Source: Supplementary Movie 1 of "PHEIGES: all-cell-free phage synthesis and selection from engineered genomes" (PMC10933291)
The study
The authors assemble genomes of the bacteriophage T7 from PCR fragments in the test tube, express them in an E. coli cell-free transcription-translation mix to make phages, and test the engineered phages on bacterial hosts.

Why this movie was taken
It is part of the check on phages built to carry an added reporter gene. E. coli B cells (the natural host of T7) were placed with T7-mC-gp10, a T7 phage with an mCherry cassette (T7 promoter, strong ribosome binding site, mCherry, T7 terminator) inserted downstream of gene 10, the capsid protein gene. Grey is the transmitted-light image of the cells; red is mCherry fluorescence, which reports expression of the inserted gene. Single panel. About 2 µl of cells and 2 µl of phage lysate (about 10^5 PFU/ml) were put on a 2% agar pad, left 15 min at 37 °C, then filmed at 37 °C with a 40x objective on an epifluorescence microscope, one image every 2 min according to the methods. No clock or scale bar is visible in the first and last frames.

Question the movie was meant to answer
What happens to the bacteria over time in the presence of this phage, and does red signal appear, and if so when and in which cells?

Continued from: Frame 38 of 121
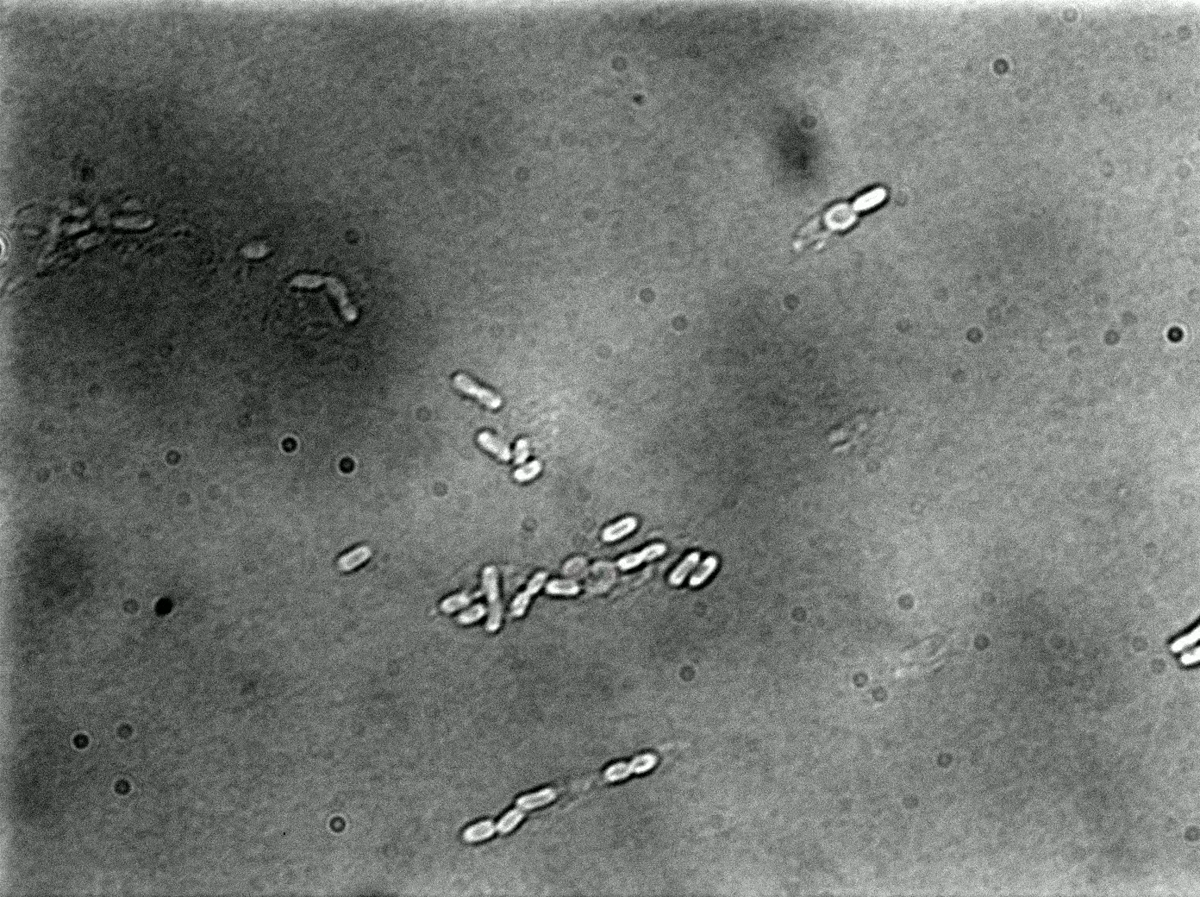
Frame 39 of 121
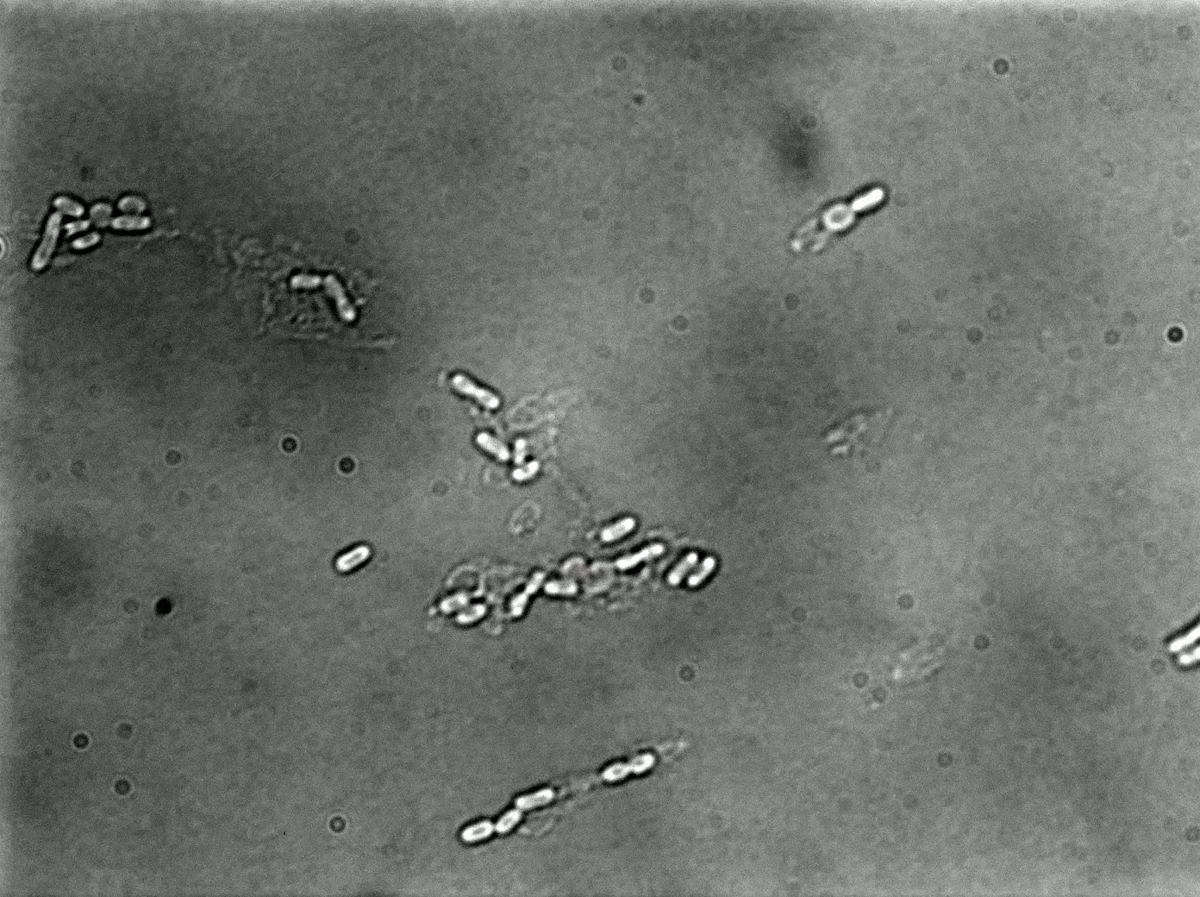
Two more cells lyse in this interval, each within one frame while its neighbours survive. The short cell between the left cluster and the adjoining block, already plump and oval for some twenty minutes, is replaced by a patch of granules, leaving only the bent pair of rods standing in that block. In the central pack, the long upright rod disappears, and pale, rounded outlines now lie beside the two short rods that flanked it. This second cell was straight one frame earlier, so endolysin can take a straight rod to collapse within a nominal two minutes, while a swollen cell can wait much longer before it fails just as suddenly.

Sharper focus shows what lysis leaves behind: loose granules around the block and faint oval shells by the central groups. These are probably emptied envelopes that stay where the cells burst, with any released phage too small to see. The left cluster's survivors are clearly bounded, so their faintness in the last frame was defocus; two of them are rounded and greyer, perhaps with weakened walls. A barely detectable trace of mCherry persists in the pale rounded cells of the central pack and nowhere else.

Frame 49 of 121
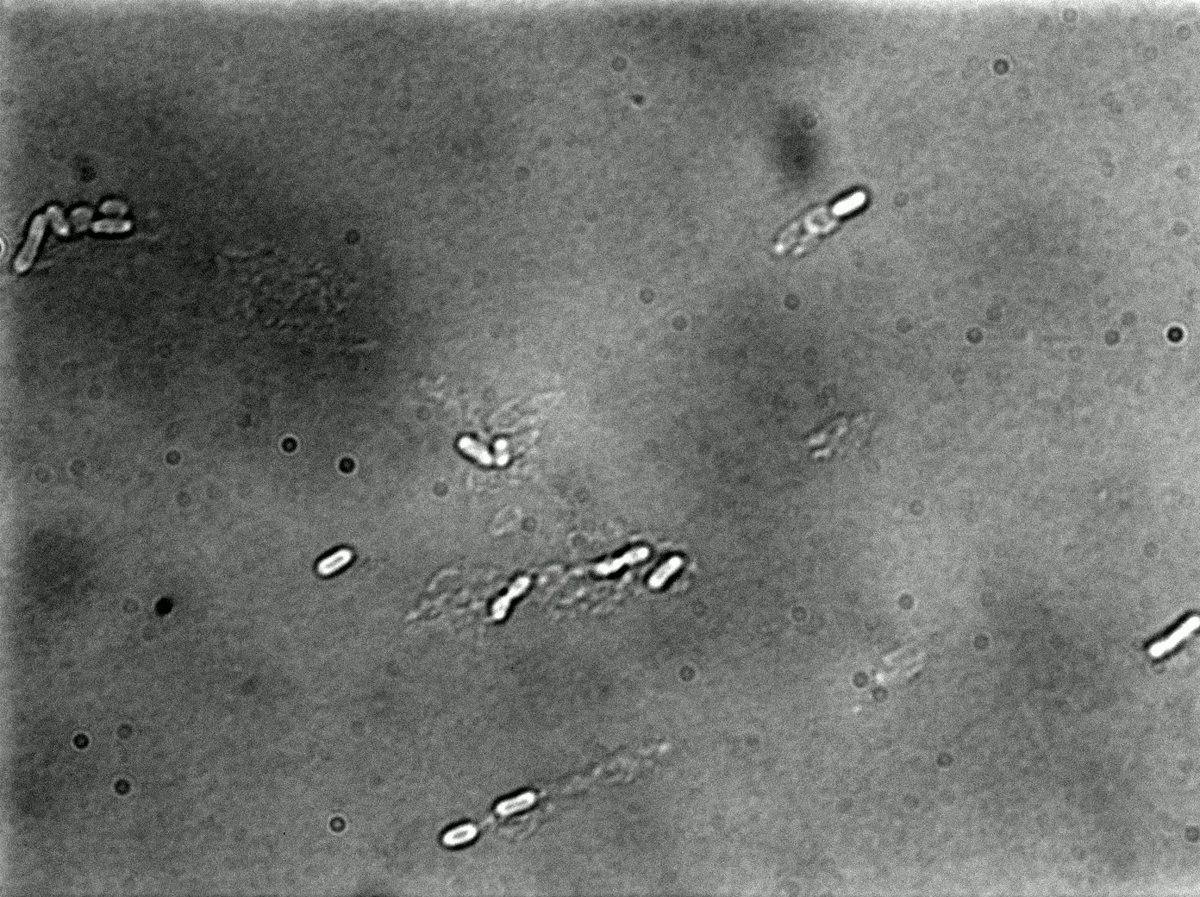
Lysis comes in a cluster, then continues more slowly. Between frames 39 and 41, nominally four minutes, about eight rods are lost: one of the block's bent pair, three cells of the lower chain, several in and beside the central pack and one at the right edge. The upper-right round cell goes with them, turning from a bright ring to a faint shell between frames 40 and 41 after about half an hour as a closed, rounded cell. Such near-simultaneous bursts in separate groups suggest a shared infection time, probably a cohort infected by earlier releases, though chance clustering is possible.

The two pale central cells that carried a trace of mCherry hold it until frame 42 and are gone at 43, taking the signal with them; soluble reporter probably diffuses away as the membrane opens. In the left cluster, one short rod rounds at frame 45 and another at 46, each gone one frame later, consistent with wall cutting before the membrane fails. The block's last rod vanishes at 47, leaving only granules.

The isolated rod survives without clear elongation. Its image, like those of the other survivors, is now so bright that a weak mCherry signal could be hidden in it.

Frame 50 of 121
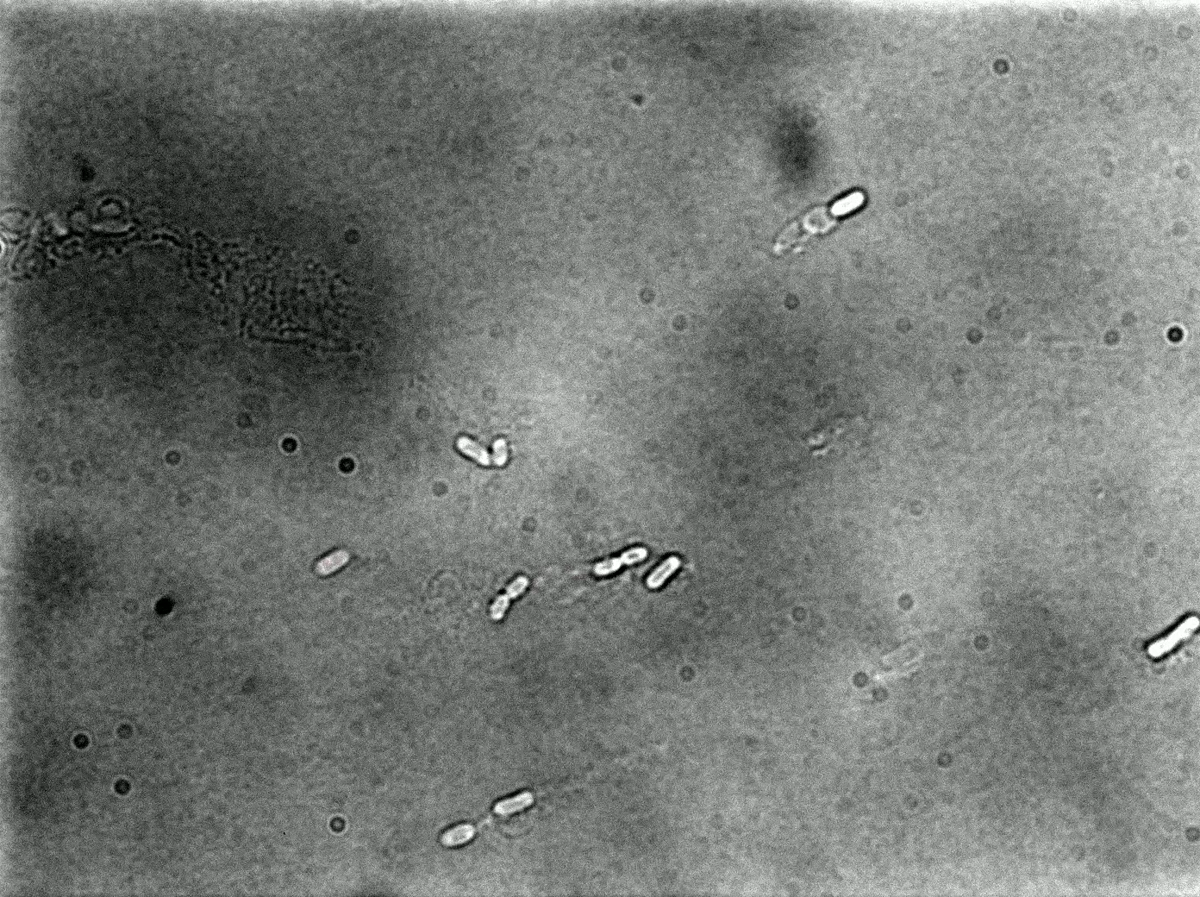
The isolated rod gives the first sign of mCherry in a rod-shaped cell: a faint tint along its length, just above background. A focus shift removes its bright glare in the same frame, so late T7 expression may have begun some minutes earlier behind it. Until about frame 38, when the rod was equally dim, it showed none.

No new lysis can be claimed with confidence in this interval. The left cluster seems to dissolve into rings and granules, but focus has shifted most strongly on that side. Its rounded cells and the rod beneath them keep their places as outlines, so these have probably not burst; the long rod at the edge is harder to trace and its fate stays open. The lower pair is greyer, which could mean leakage but follows the same focus trend.

The new focus exposes the remains of earlier lysis: a mat of granules fills the block and runs back to the left cluster, with a thin straight trail near where the long rod collapsed. Envelope fragments probably stay stuck to the pad long after the burst. No intact rod stands among them, supporting the block's complete loss. Two central survivors show mid-cell constrictions, so division had probably begun, though completion is not visible.

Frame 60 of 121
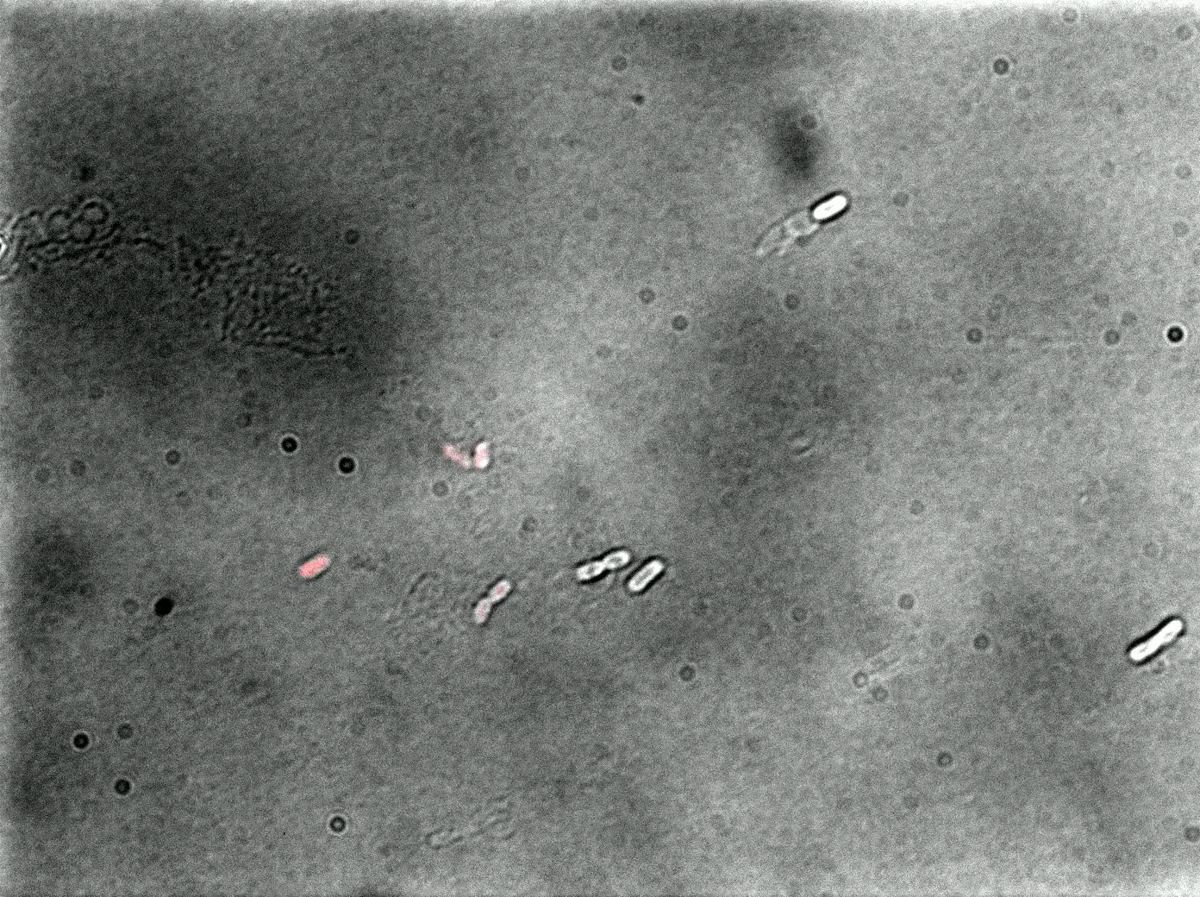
The reporter is now clearly on: T7 late genes are being expressed visibly in a few surviving cells. The isolated rod leads and brightens steadily along its length, so it was infected but slow to lyse. The upright cell of the upper central pair follows at frame 52 and its slanted partner at 56; in the nearby constricted pair the upper half lights up by about 54 and the lower by 56. A delayed lysis would give mCherry time to accumulate and mature, so the rise need not mean continuous synthesis. Slow metabolism in starved cells is one possible cause.

At frame 60 these cells look paler, especially the slanted one, whose outline breaks up while mCherry remains. Its envelope may be failing, though focus may contribute.

Other cells yield differently. In the left cluster, the rod beneath the domed cell rounds up at frames 55-56 and stays closed, without mCherry. Both rods of the lower pair become ghosts, one by frames 53-55 and the other by 57, also without visible reporter. The central trio, right-edge rod and upper-right end rod stay bright and essentially unlabelled, so they may be uninfected or earlier in infection, but their glare could hide a weak signal.

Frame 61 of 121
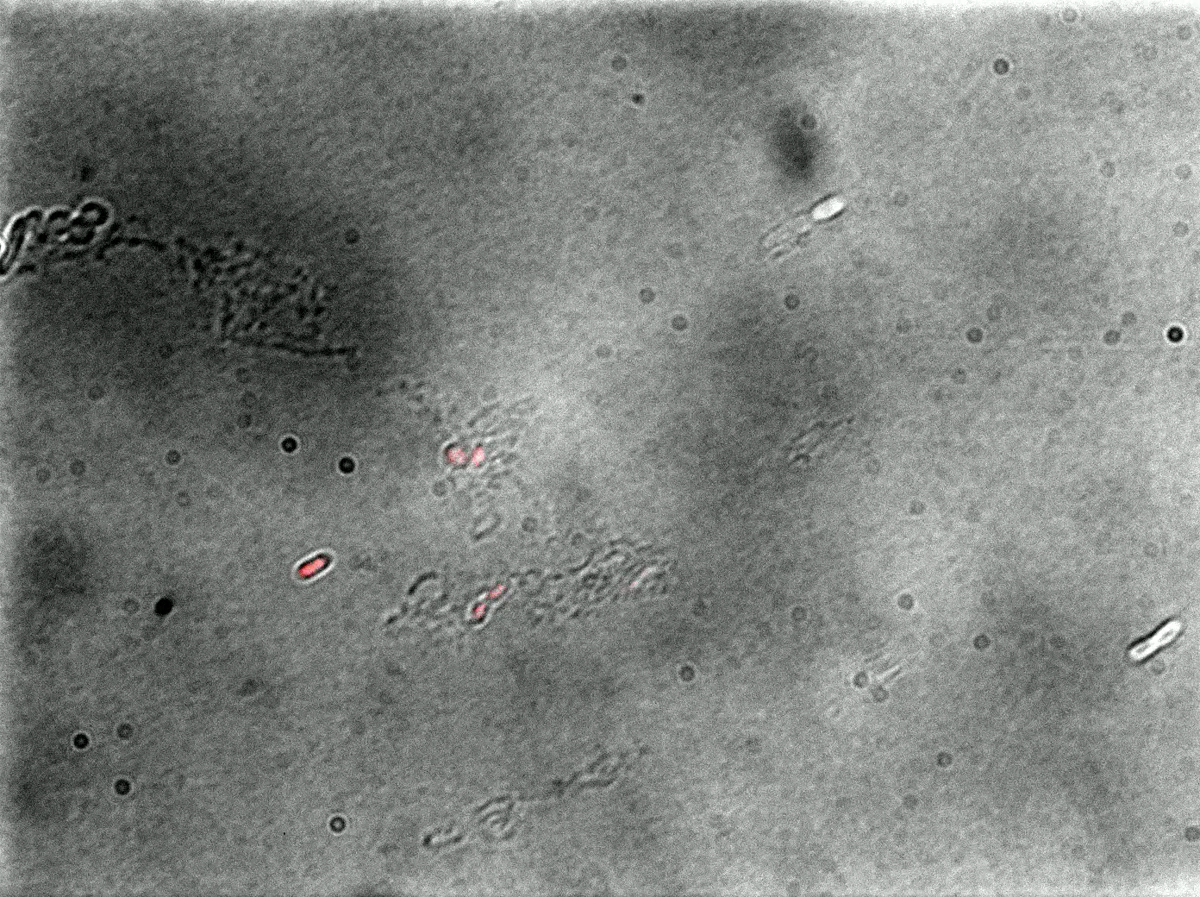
One cell of the upper central pair loses its rod shape: the slanted one now appears compact and rounded, still holding mCherry, so its wall has probably yielded before its membrane. Its upright partner keeps mCherry as a compact body.

Most other changes come from a focus shift, which matters for reading the reporter. The three bright survivors of the central group, a constricted pair and the rod beside it, turn into faint, ragged outlines all at once; a simultaneous lysis would look similar, but the shift affects the whole field and their fate cannot be read from this frame. With the glare gone, a faint mCherry streak shows along the single rod, so this cell has probably begun late T7 expression behind its bright image. The adjacent constricted cell still shows none.

mCherry looks much stronger in the isolated rod and the labelled constricted pair, but a jump within one interval is more likely unmasking by the darker interiors than a burst of synthesis. The upper-right rod loses its dark border, most likely for the same reason, and the right-edge rod looks intact, with a mid-cell waist now visible. In the left cluster the rounded cells stand out as closed dark-rimmed rings, so they have not burst.

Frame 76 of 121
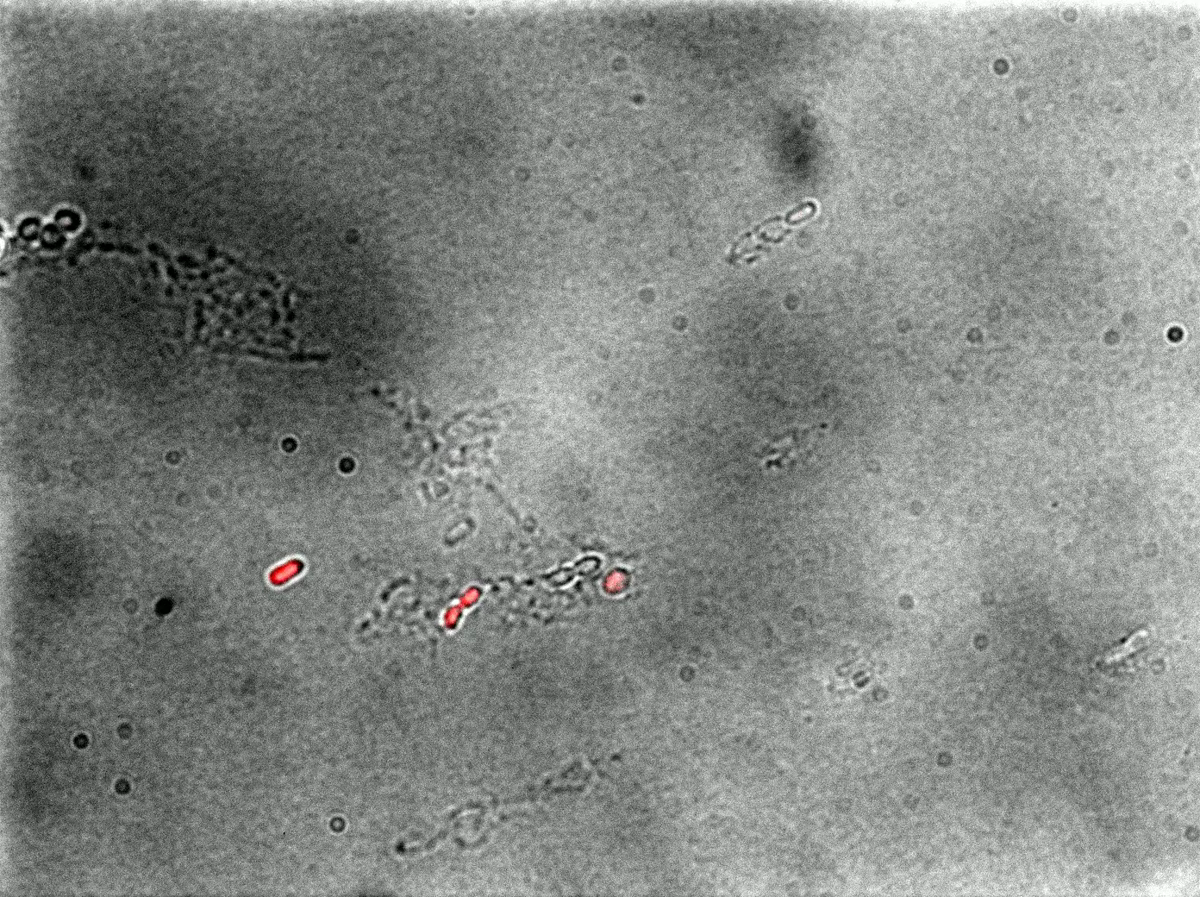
Late T7 expression continues in the surviving labelled cells, while lysis shows where the reporter goes. In the upper central pair, the rounded slanted cell loses its mCherry by frame 62 and its partner by frame 64, each within one interval, leaving only granules. Soluble mCherry has probably diffused away through the opened envelopes, so debris from any labelled cell soon goes dark. The isolated rod and constricted labelled pair brighten steadily without clear elongation, consistent with further synthesis or maturation.

The faint streak in the central group resolves by frames 67-69 as an intact mCherry-bearing rod, and the constricted cell beside it returns as a pale, closed, unlabelled outline, so neither had lysed. At frame 74 this rod turns abruptly into a short, broad body yet keeps mCherry, supporting the idea that its wall yields while the membrane still holds protein.

The right-edge rod pales and looks ragged by frame 69, but its place and length hold, so focus may explain this. With its glare gone it still shows no mCherry. The upper-right rod keeps its outline and shows a first trace of mCherry at frame 76. The left cluster's rounded cells persist as closed rings with at most a trace of signal, while its outer rods drift out of view.

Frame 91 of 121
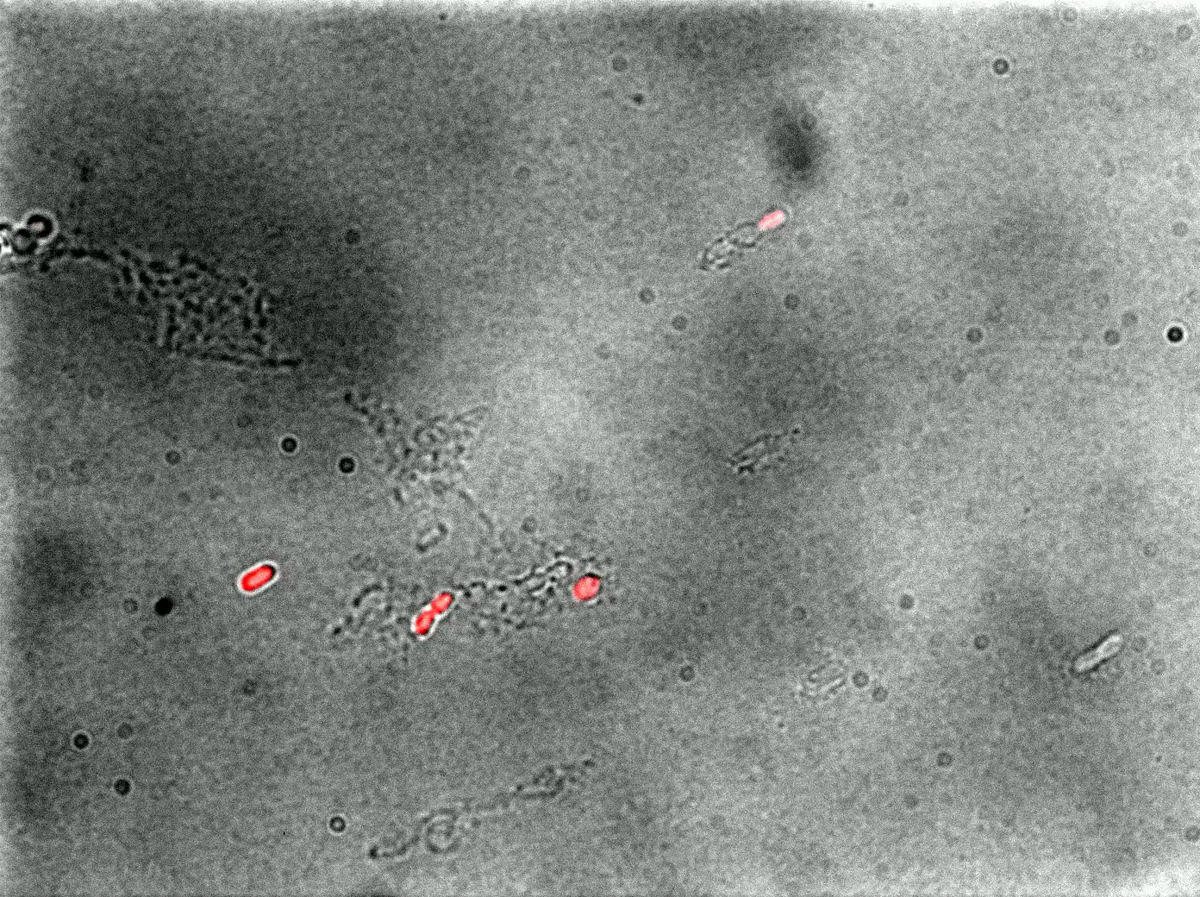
Late T7 expression now reaches one of the last survivors: mCherry strengthens in the upper-right end rod from frame 77 through frame 91, although its neighbours lysed long before. This rod was therefore infected late or progressed unusually slowly; the movie cannot say which. It keeps its rod shape, so its wall has not obviously yielded.

The rounded central cell also brightens while staying closed, suggesting that wall damage need not stop mCherry synthesis or maturation. The left cluster offers a stronger case. The cell that domed there at frame 14, more than two hours ago, gains clear mCherry at frame 80 and brightens until 87; the signal then falls over two frames to a trace, although its ring stays in place. The membrane probably became leaky without the envelope breaking up, a slower end than the one-frame bursts. Two other rounded cells beside it stay unlabelled.

The unlabelled constricted cell beside the rounded central cell keeps a faint, uneven outline, and the right-edge cell is again a continuous rod with a waist; both show no mCherry even without glare. Neither can be called lysed. The isolated rod and labelled constricted pair persist, with no clear elongation or separation.

